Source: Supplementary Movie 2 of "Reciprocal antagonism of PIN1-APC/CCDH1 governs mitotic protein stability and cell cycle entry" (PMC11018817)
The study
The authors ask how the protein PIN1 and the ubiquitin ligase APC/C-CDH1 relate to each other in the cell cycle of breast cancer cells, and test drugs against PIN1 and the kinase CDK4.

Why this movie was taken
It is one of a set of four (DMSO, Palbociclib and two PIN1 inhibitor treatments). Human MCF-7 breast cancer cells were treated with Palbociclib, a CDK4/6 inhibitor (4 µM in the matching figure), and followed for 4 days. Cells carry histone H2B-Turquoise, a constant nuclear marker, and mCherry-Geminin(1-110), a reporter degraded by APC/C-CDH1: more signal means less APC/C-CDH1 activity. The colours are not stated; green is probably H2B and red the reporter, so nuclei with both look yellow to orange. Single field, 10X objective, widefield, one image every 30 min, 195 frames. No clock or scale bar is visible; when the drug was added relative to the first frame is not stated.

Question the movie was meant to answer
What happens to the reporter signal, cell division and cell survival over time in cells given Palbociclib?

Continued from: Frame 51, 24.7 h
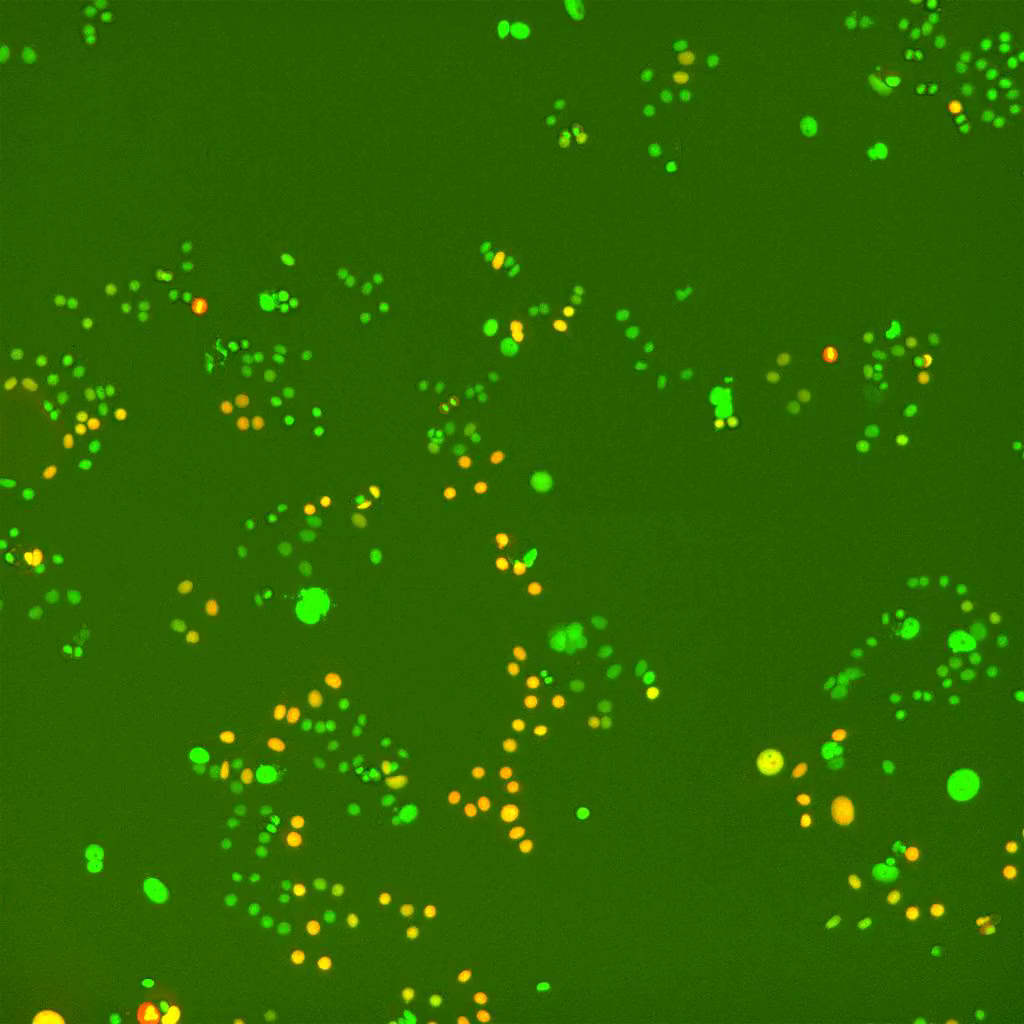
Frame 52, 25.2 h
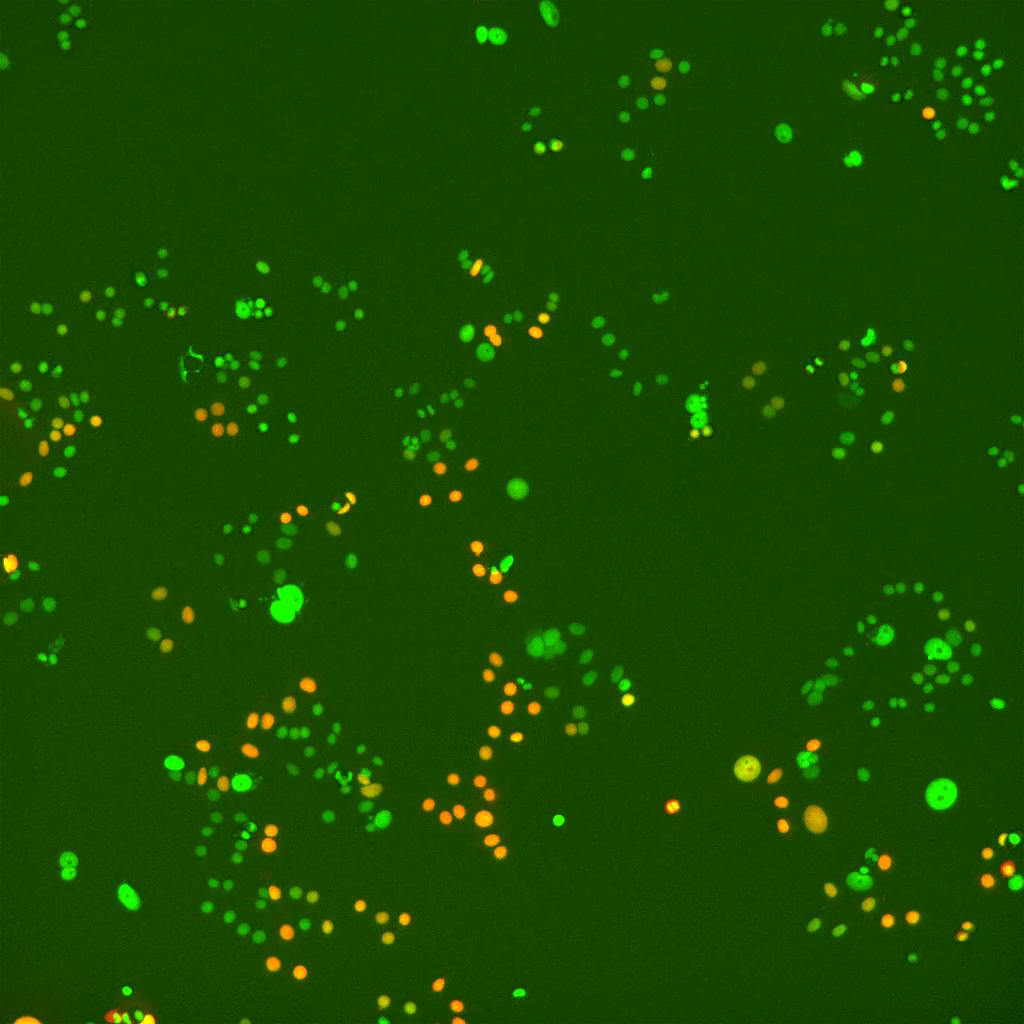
Cells that were in mitosis when the dish was probably handled are finishing it, so APC/C activation at mitotic exit survived the disturbance. The remaining upper-left metaphase cell has become a close pair with only traces of reporter. The plate beside the right-hand cluster has separated its chromatids and lost nearly all reporter, so that cell was viable even if it had been displaced. A bright mitotic cell at the bottom edge has also divided, and the pair in the upper group has moved apart and is still clearing reporter.

Another reporter-filled mitotic cell now sits in formerly empty ground right of the lower-centre colony, probably a loosely attached rounded cell that detached and resettled. The field shifts again, and the background falls, restoring contrast without new Geminin accumulation.

The lower-centre colony remains reporter-rich and undivided. If Palbociclib has just been added, half an hour is too short to show a G1 arrest; the test is whether these new daughters stay low.

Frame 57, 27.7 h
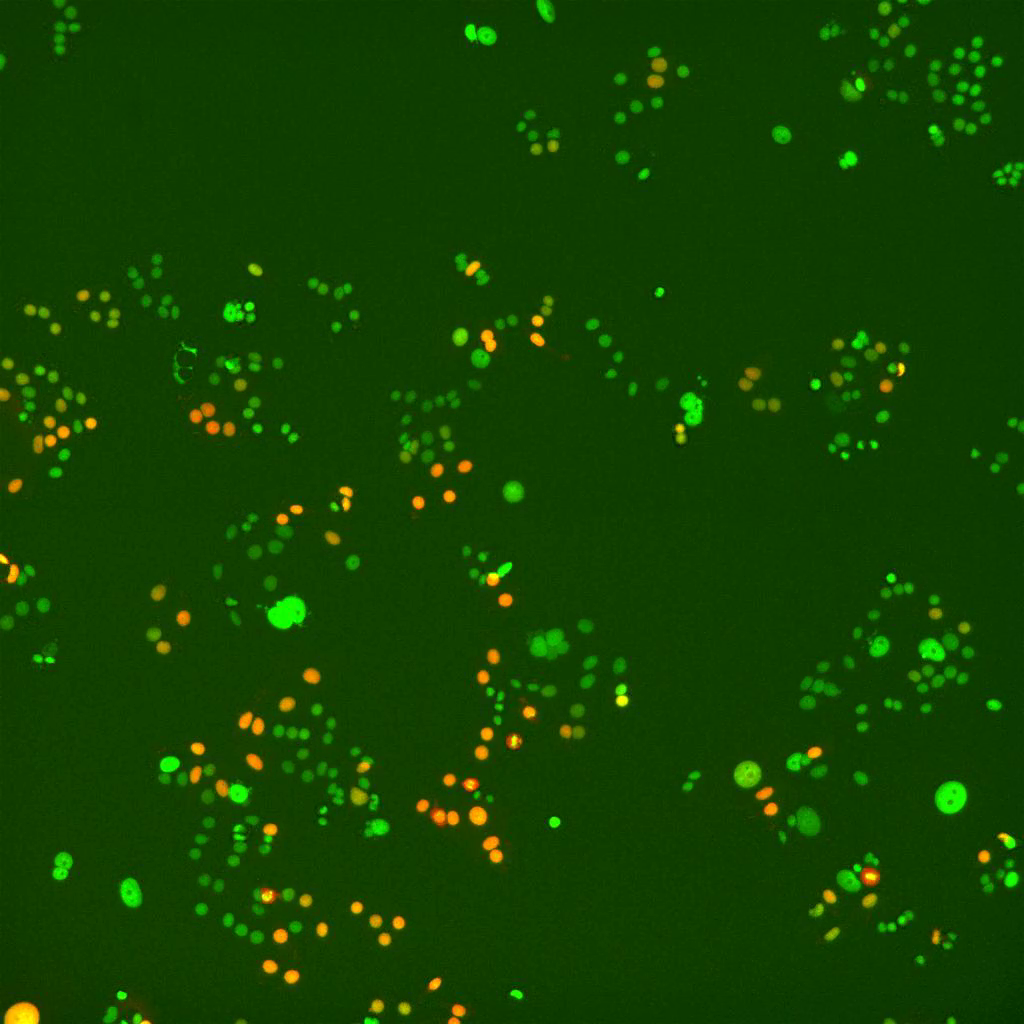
G2 cells in the lower-centre colony are now entering mitosis in close succession, confirming that their high Geminin marked cells heading for division. At the top of the chain, two neighbours round up together by 25.7 h, separate their chromatids by 26.2 h and become four reporter-poor daughters by 26.7 h. A second adjacent pair repeats this about an hour later, and several colony cells are in mitosis at 27.7 h. Such pairs are probably sisters with closely matched cycles. The displaced mitotic cell in the open ground also divides and clears its reporter, so it was viable.

The large neighbour of the largest nucleus now loses all its reporter without visible mitosis while its H2B stays level. The decline had already begun around 23 h, before the dish was handled, and speeds up until the signal is gone by about 27 h, so the drug cannot have started it. The third very large nucleus is fading more slowly, to less than half its earlier level. Both fit APC/C-CDH1 reactivation from G2, probably leaving polyploid cells.

Some cells in the upper-left colonies and a small right-hand group gain Geminin while neighbours stay low. If drug entered near 24.7 h, they may already have committed to S phase; the new daughters are too young to test arrest.

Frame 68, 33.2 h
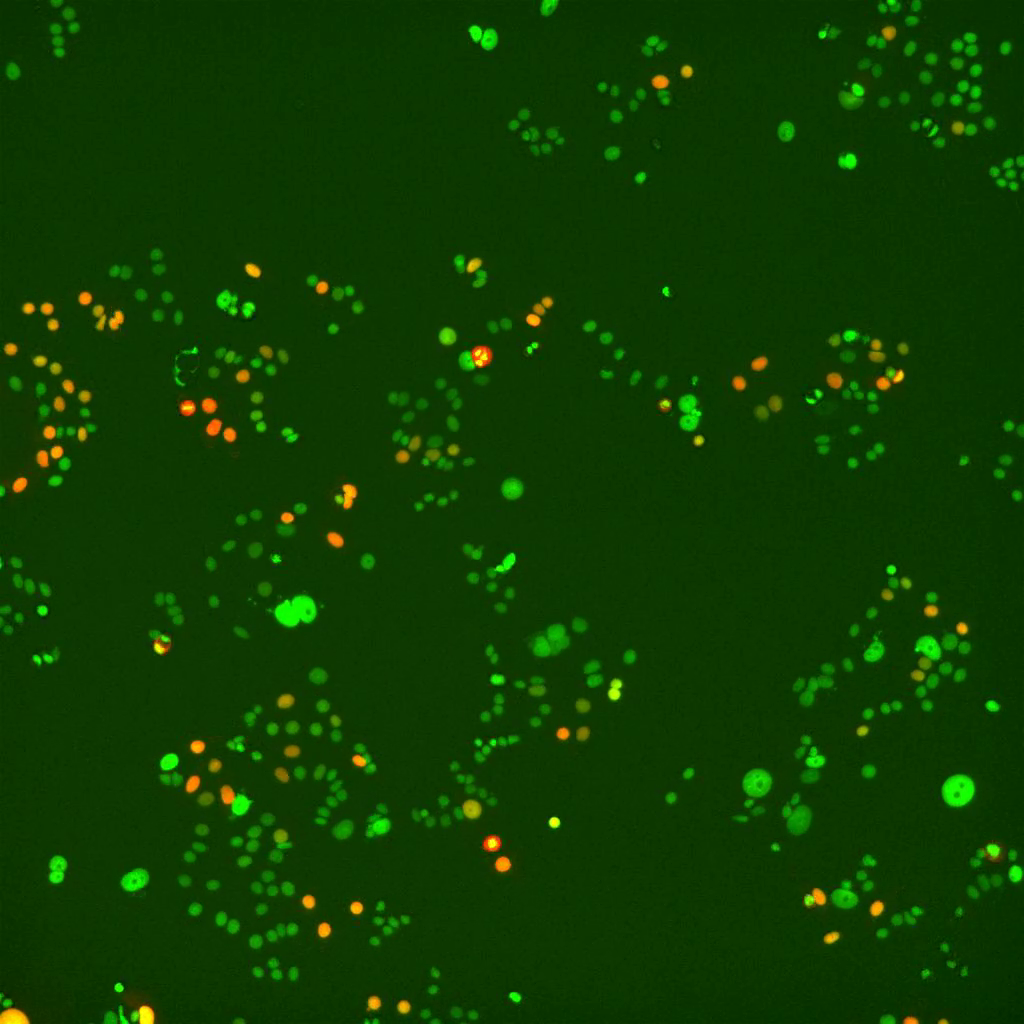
The lower-centre colony has nearly emptied its S/G2 pool through ordinary mitosis. Two upper members of the chain are in metaphase at 29.7 h; one has separated its chromatids by 30.2 h and the other by 30.7 h, and both have low daughters by 31.2 h. Others follow through 33.2 h. Daughters born near 26.7 h have stayed low for over six hours, which fits a G1 arrest but is not yet longer than ordinary G1.

More unusual, several cells lose Geminin without visible mitosis: an enlarged nucleus above the lower-left colony fades over a few hours, a large one in the lower-centre colony drops sharply by 33.2 h, and the third giant nucleus finishes clearing by about 32 h. APC/C-CDH1 is probably reactivating in interphase; CDK4 inhibition might help, but two such fades began before 24.7 h, so it is not required.

Arrest is incomplete: left-edge cells continue raising Geminin, and a few formerly low nuclei elsewhere have newly become rich. Two abutting reporter-rich nuclei in the upper-centre group condense together at 32.2 h inside one large rounded cell, probably a binucleate cell. Its chromatin forms several masses, suggesting a multipolar spindle.

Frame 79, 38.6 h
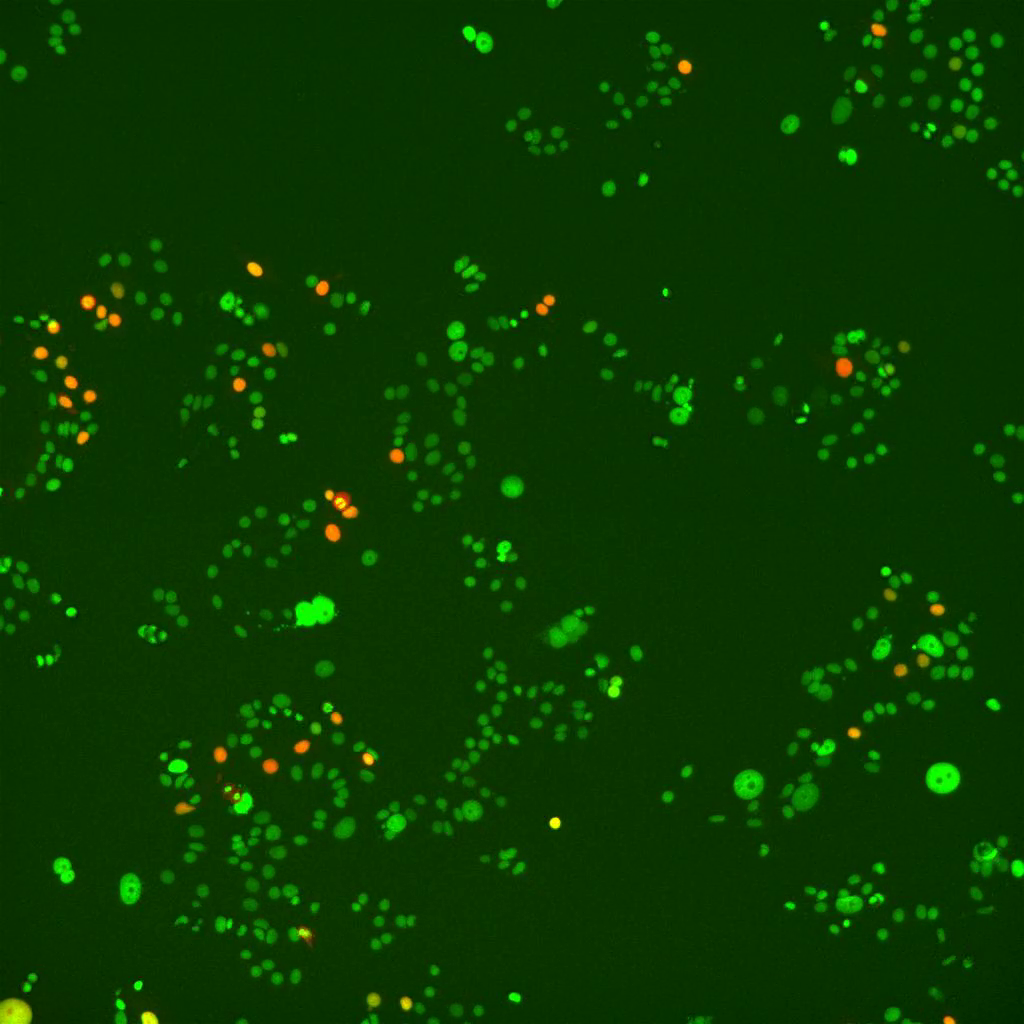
The population is emptying its S/G2 pool faster than it refills it, as expected if CDK4/6 inhibition around 24.7 h blocked new G1 exits while committed cells finished. Only about a tenth of nuclei now carry clear reporter, against about a third at 24 h, whereas the DMSO field still has about a third. The reporter-rich cells in the left-centre row divide one after another from 33.2 h, leaving only reporter-poor daughters there by 36.6 h. Lower-right cells also give way to low nuclei, and the multipolar cell clears its reporter by 33.6 h, leaving a cluster of several nuclei. In the lower-centre colony the low cells stay low, about 12 h after the earliest divisions, which strengthens the case for arrest.

Several intermediate nuclei in the central colony, the large lower-centre nucleus and a right-hand pair fade without visible mitosis. APC/C-CDH1 probably reactivates in these interphase cells, although reduced reporter synthesis could contribute. A giant nucleus in the DMSO dish clears in the same way over these hours, so Palbociclib is not needed for such fades.

Arrest remains incomplete: some lower-left nuclei and one central nucleus that already carried reporter gain more, probably advancing through S/G2. Mitoses continue too: two neighbours in the lower-left colony condense one after the other from 36.6 h, and both have separated their chromatids by 38.6 h.

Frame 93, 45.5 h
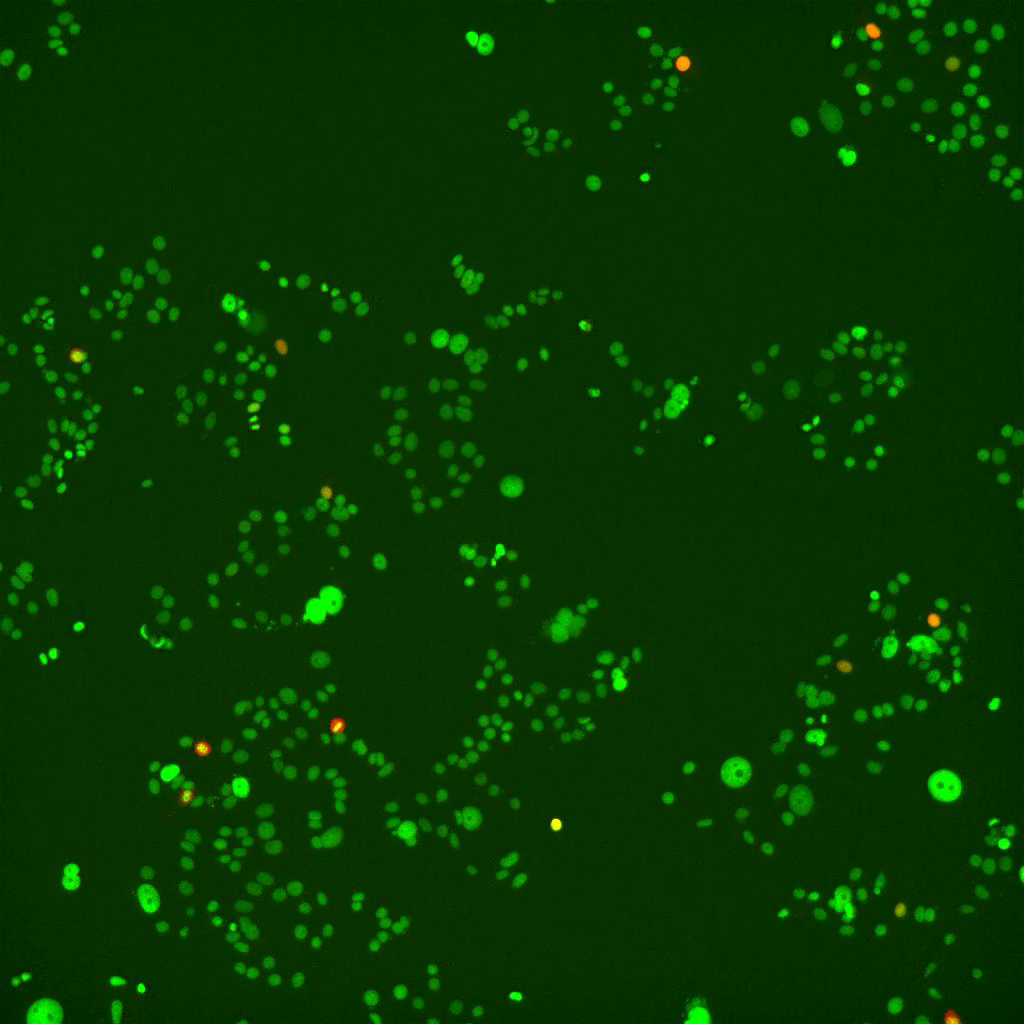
The population has nearly drained its S/G2 pool, as expected when CDK4/6 inhibition blocks new G1 exits but lets committed cells divide. About 2% of nuclei are clearly reporter-positive, against about a third in the DMSO field. Nuclei have risen from roughly 350 at 24.2 h to 460, a gain close to the hundred or so that were reporter-positive at 24.2 h, which fits most committed cells dividing once and stopping. Most left-edge cells that were reporter-rich have given way to low nuclei, with one still in mitosis. In the lower-left colony, two cells reach metaphase at 39.6 h and a third divides around 42 h; the last three strongly reporter-rich cells are in mitosis by 45.5 h. The large cell in the right-hand colony spreads its reporter through the cell body at 42.6 h, shows irregularly separated chromatin at 43.1 h and has cleared its reporter by 43.5 h.

APC/C-CDH1 probably also reactivates without division: the giant nucleus at the bottom-left corner loses its reporter over about 2.5 h with no visible mitosis.

Lower-centre cells remain low almost 19 h after the earliest divisions, whereas many low cells before 24.7 h refilled within hours. This strengthens the case for G1 arrest beginning near 24.7 h. Arrest still leaks slightly, since a couple of low right-hand nuclei gain modest reporter. There is no widespread cell loss.

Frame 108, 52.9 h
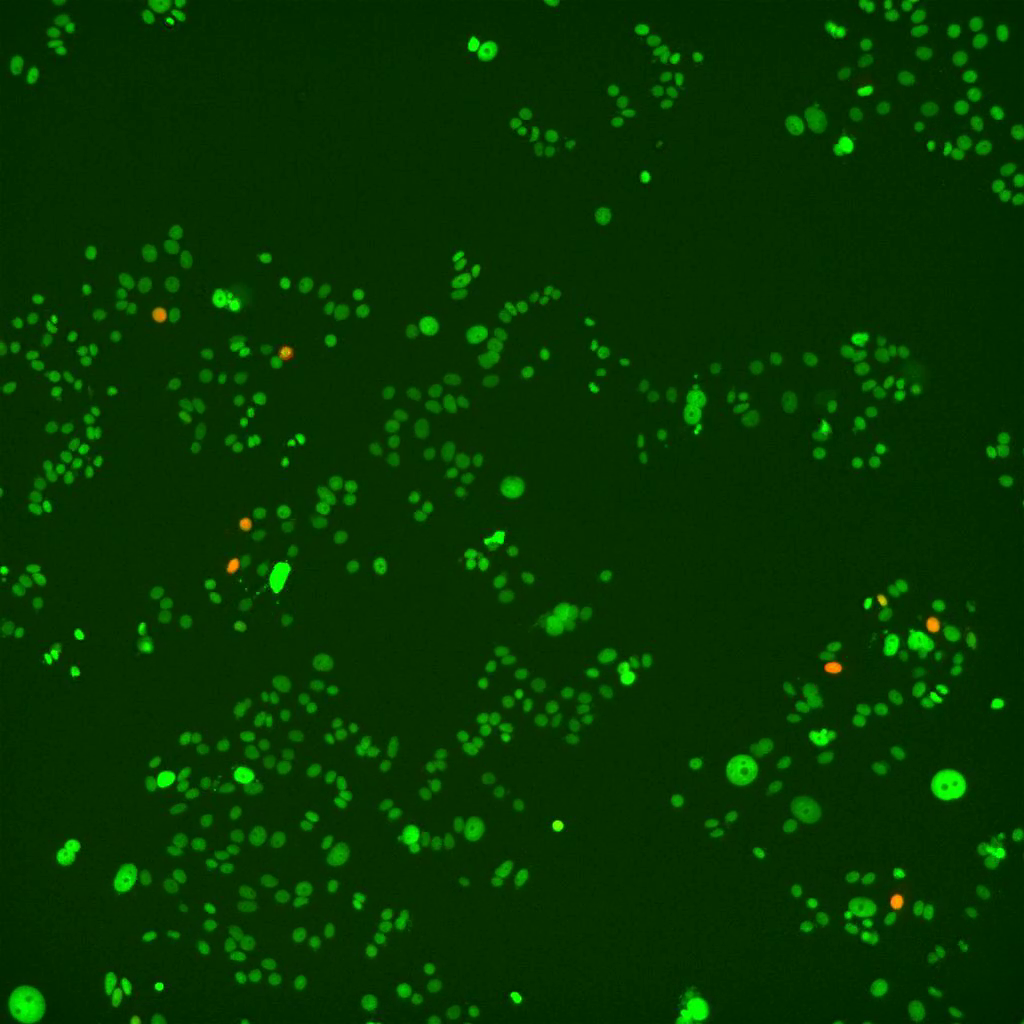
The population is largely held in an APC/C-CDH1-active, G1-like state, with a small leak. The last committed cells exit: the three lower-left mitoses finish and clear their reporter by 46.5 h. The rich cell in the upper-centre colony stays rich for hours, rounds up near 49.5 h and is a nearly reporter-free pair by 50.5 h. Hundreds of other nuclei stay low, lower-centre daughters included, now about 26 h after the earliest divisions.

A few cells escape. Two neighbouring nuclei in the left-centre colony, faint at 45.5 h, climb in parallel over about seven hours, and one in the upper-left group follows from about 48 h. Several right-hand nuclei also gain reporter. This fits late S-phase entry, perhaps through cyclin E-CDK2 activity. Conversely, an intermediate nucleus in the left-centre colony fades by 48 h without visible mitosis, probably through APC/C-CDH1 reactivation.

The large bright clump abruptly becomes one compact mass after 51.5 h, possibly local death or detachment, but there is no widespread cell loss.

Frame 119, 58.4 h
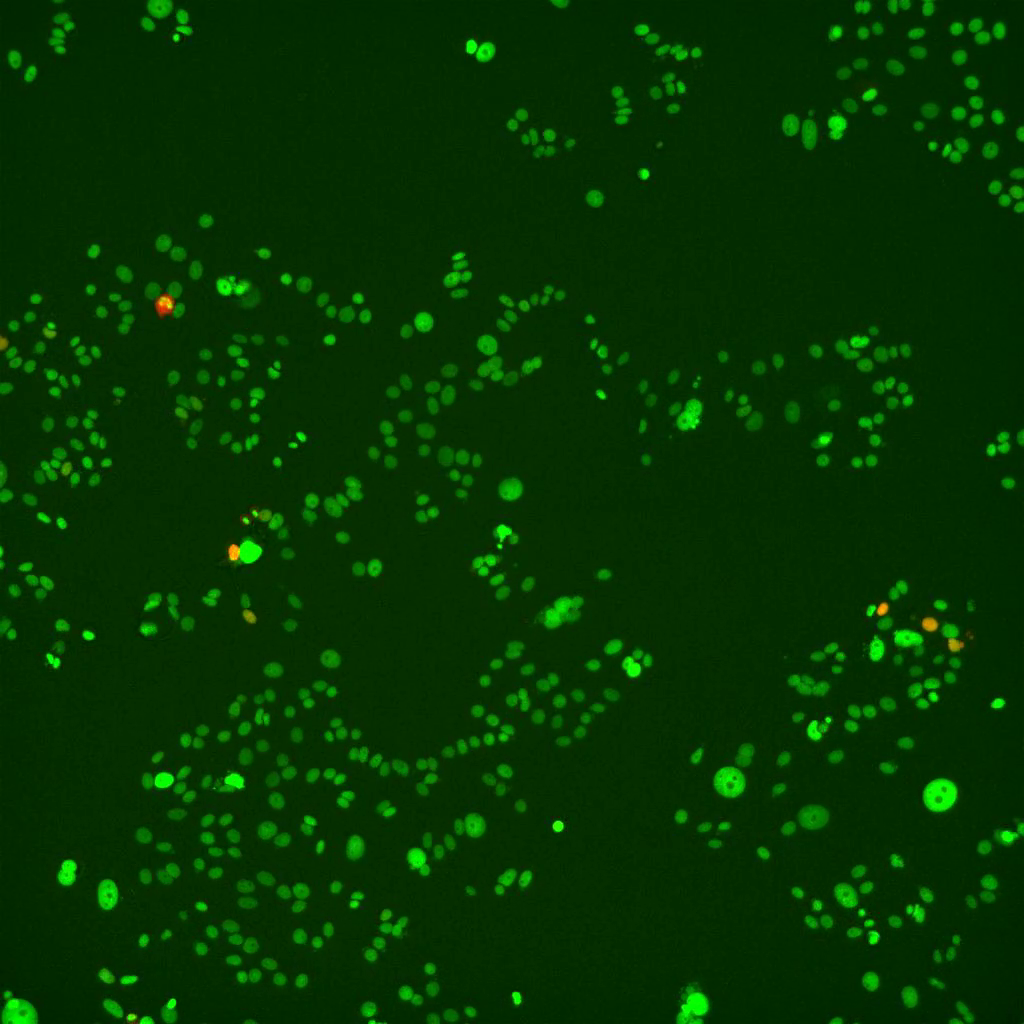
The few cells that leaked past the Palbociclib block are now completing the cycle, so escape is productive rather than a transient rise in Geminin. Of the left-centre neighbours whose reporter climbed in parallel from about 45.5 h, one has separated its chromatids and lost most of its reporter by 58.4 h; the other stays rich. The upper-left escapee, rising since about 48 h, now looks mitotic, with reporter spread through the cell. This takes roughly 10–13 h from first visible reporter to mitosis, suggesting that CDK2 and CDK1 can drive S/G2 and division once G1 is passed, even with CDK4/6 inhibited. A lower-right cell and one of the right-hand rich cells also lose their strong reporter within about an hour, consistent with mitosis.

New escapes remain rare: a nucleus below the left-centre pair gains Geminin slowly, as do a right-hand nucleus and several left-edge cells. Hundreds stay low, with lower-centre daughters now about 32 h past the earliest divisions. The field shows no widespread death, so the arrest remains mainly cytostatic.

